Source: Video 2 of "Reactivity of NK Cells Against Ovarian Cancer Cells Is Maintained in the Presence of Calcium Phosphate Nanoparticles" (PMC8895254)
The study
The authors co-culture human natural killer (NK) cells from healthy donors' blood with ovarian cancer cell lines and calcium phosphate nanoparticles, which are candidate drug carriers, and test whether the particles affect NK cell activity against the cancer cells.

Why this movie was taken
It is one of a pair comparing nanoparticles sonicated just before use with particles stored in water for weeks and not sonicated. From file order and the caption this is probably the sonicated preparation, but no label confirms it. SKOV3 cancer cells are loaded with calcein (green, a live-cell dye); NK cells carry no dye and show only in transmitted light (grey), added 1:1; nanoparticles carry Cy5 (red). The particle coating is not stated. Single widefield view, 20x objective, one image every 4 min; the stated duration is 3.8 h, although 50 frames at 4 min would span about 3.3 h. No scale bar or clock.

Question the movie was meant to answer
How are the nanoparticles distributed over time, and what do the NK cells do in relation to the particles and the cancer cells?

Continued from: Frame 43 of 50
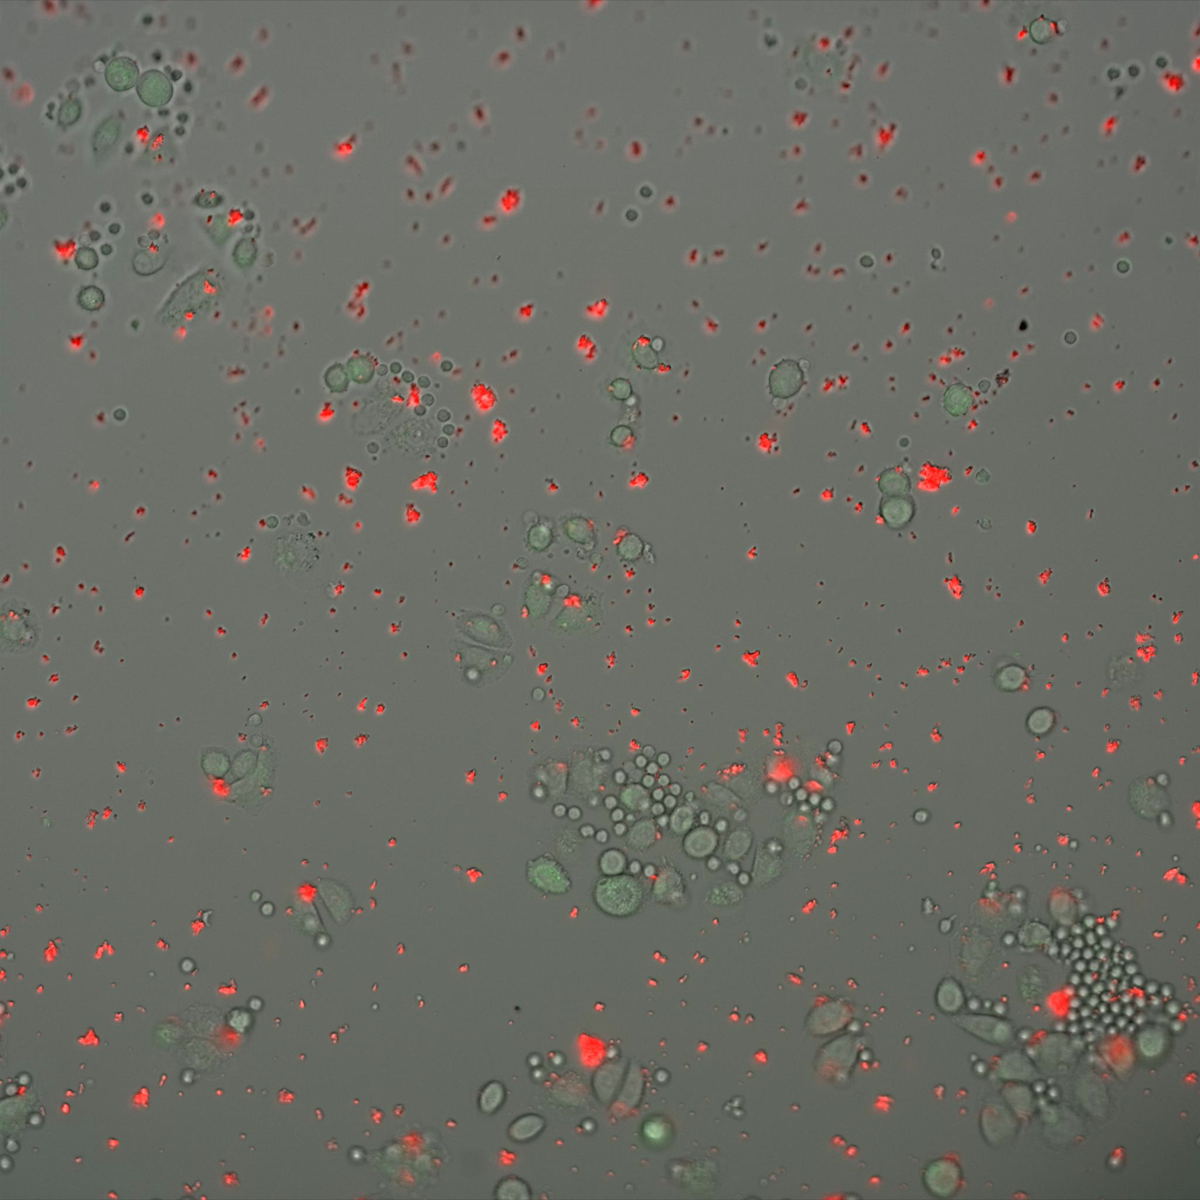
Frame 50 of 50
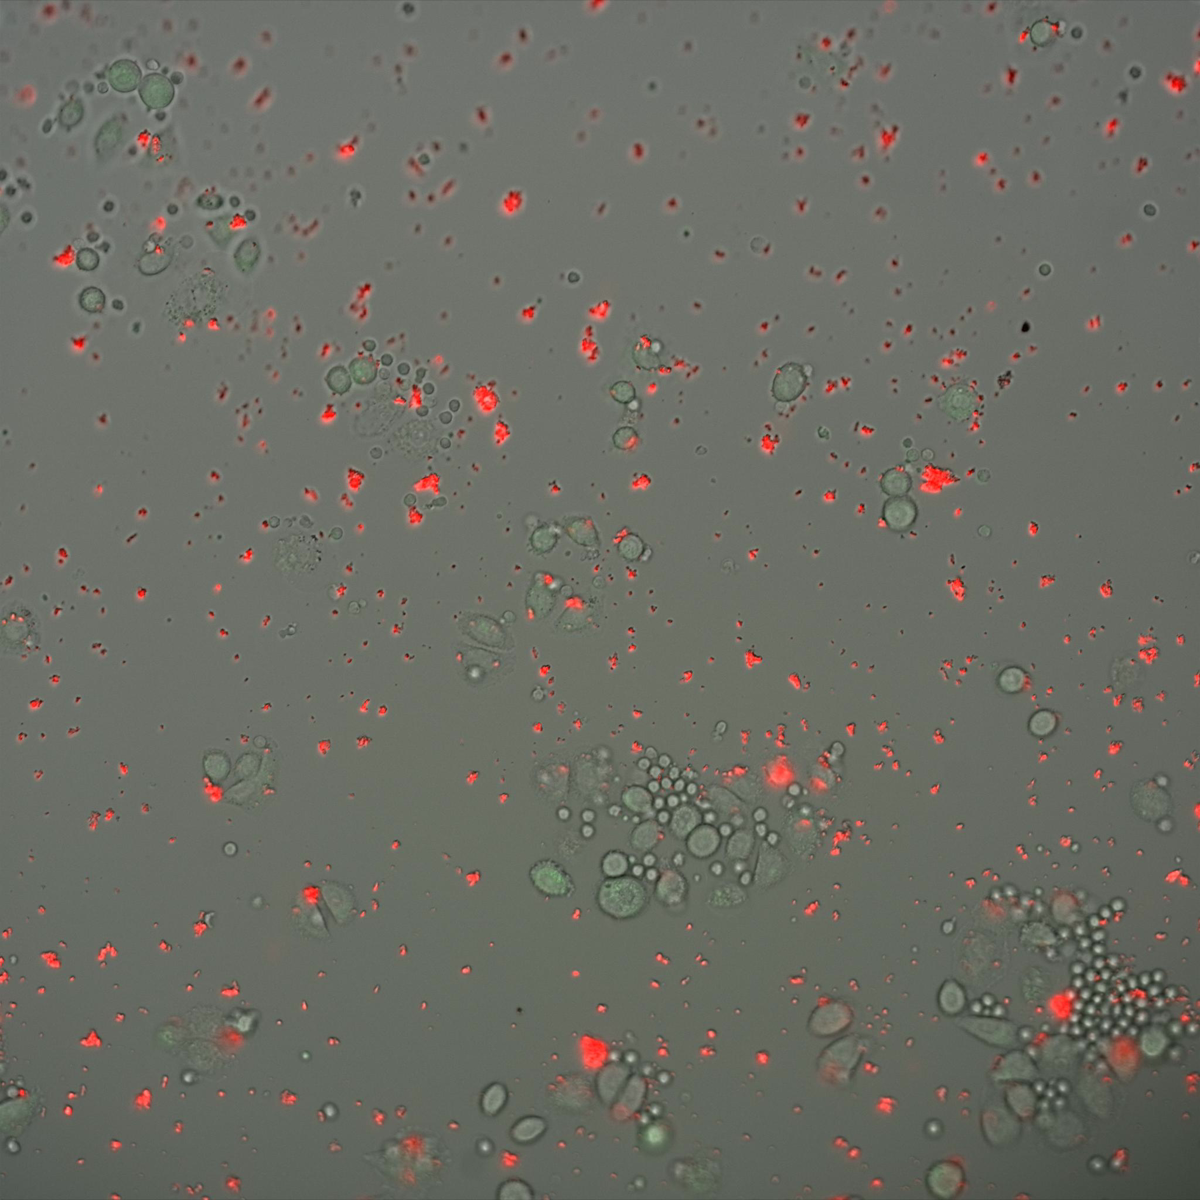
NK cells are still switching contacts while killing continues. At the dead-cell site, the packed cluster thins in its upper arm and sends cells to the upper border of the right-hand SKOV3 island, while another small group gathers in the hollow between that island's lower cells, suggesting weak adhesion and continued crawling. The group at the central island's right end largely disperses, so its tightening was temporary, whereas the upper pocket remains crowded.

In the upper-left group, the elongated SKOV3 cell collapses into a grainy remnant within one step and loses about half the little calcein it had left, consistent with lysis. An agglomerate lay on it and no NK cell is clearly attached, so the cause is unresolved. The rounded cell above the right-hand pair spreads and ruffles its margin at the end, but its calcein fades no faster than before, so this may be spreading as well as injury. The trio's two rounded survivors still hold dye.

Most large Cy5 agglomerates remain in place. Three NK-sized cells nevertheless stay docked on agglomerates in open space, one for nearly two hours, so stable attachment does occur, though without visible uptake or long-range transport. NK cells therefore stay active among particles and gather mainly at tumour sites, but one field without a particle-free control cannot show whether particles alter killing.

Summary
NK cells search by crawling and brief contacts, adhere to some cancer cells and probably kill a few by membrane rupture, read here as calcein loss far faster than in neighbours. In the first 16 min they redistributed quickly and began collecting in the central SKOV3 island's upper pocket. The first two probable killings came together by 20 min (lower-left cluster and central island's lower edge, each losing about half its dye in one step), and a third by 32 min (right-hand island, about four-fifths lost at once). NK cells then massed at that site, reaching about twenty by 56 min and a larger packed cluster by 112 min, which was thinning at one end and spreading along the island by 196 min. Other gatherings formed, dispersed and re-formed. Further losses followed to the end, including one at an isolated cell with long-standing NK contacts at about 144 min, but many SKOV3 cells kept some dye. Calcein faded steadily in all cells, probably mainly bleaching, so late losses are harder to read. Discrete Cy5 spots rose from about 50 to 165 by 56 min, 270 by 112 min and 320 at the end; once settled, most stayed put. Times assume 4-min intervals.

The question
The movie answers it partly. Visible nanoparticles are agglomerates, present at frame 1, much more numerous by frame 15 and scattered over substrate and cancer cells through frame 50; dispersed single particles could be missed. The companion movie has larger aggregates, the largest about three times the area of the largest here, that shift often, whereas settled ones here rarely move; this supports, but does not prove, that this is the sonicated preparation. Most NK contacts with agglomerates were brief (frames 2–5), but three NK-sized cells docked on agglomerates and stayed to the end (from frames 21, 31 and 39). One docked cell nudged its agglomerate, and one joined pair moved together once, perhaps by drift; no uptake or long-range carriage is shown. Lasting NK groups formed mainly at SKOV3 sites, sometimes beside large agglomerates (frames 15–50), so particles neither repelled them nor visibly stopped their crawling. Probable killing continued (frames 6, 9, 14, 31, 37). Uptake by cancer cells is unresolved; one overlap proved loose (frame 37). Without a particle-free control or confirmed preparation, effects on killing cannot be judged.

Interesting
1. NK cells massed around one dead SKOV3 cell (frames 10–50). Its death might recruit others through chemokines or exposed ligands, but the adjacent large agglomerate and passive settling are alternatives. The clustering is clear; its cause is not. Tracking dyed NK cells with chemokine-receptor blockade, and with particles or dead cells alone, would test this.

2. SKOV3 cells shared an abrupt first loss of calcein, from about two-fifths to four-fifths in one step, but some then held a grainy residue while others drained over about 20 min; one blebbing cell lost most of its blebs and kept its dye (frame 36). This could mean lysis with trapped dye, as reported for NK-killed tumour cells (PMC4619620), different pore sizes, or partial membrane repair. I am fairly sure of the different courses, less of the mechanisms. A membrane-impermeant DNA dye, a caspase reporter and perforin inhibition or calcium chelation would separate them.

3. A few NK-sized cells held on to agglomerates for about 45 min to nearly 2 h while most walked past. They might be binding particles through surface receptors or adsorbed serum protein, or be exhausted or dying cells that merely stick; the unlabelled cells could also be other lymphocytes. The attachment is clear, the reason is not. Dyed NK cells with a viability marker and confocal sections, at matched agglomerate sizes, would tell binding from uptake and show whether docked cells can still kill.

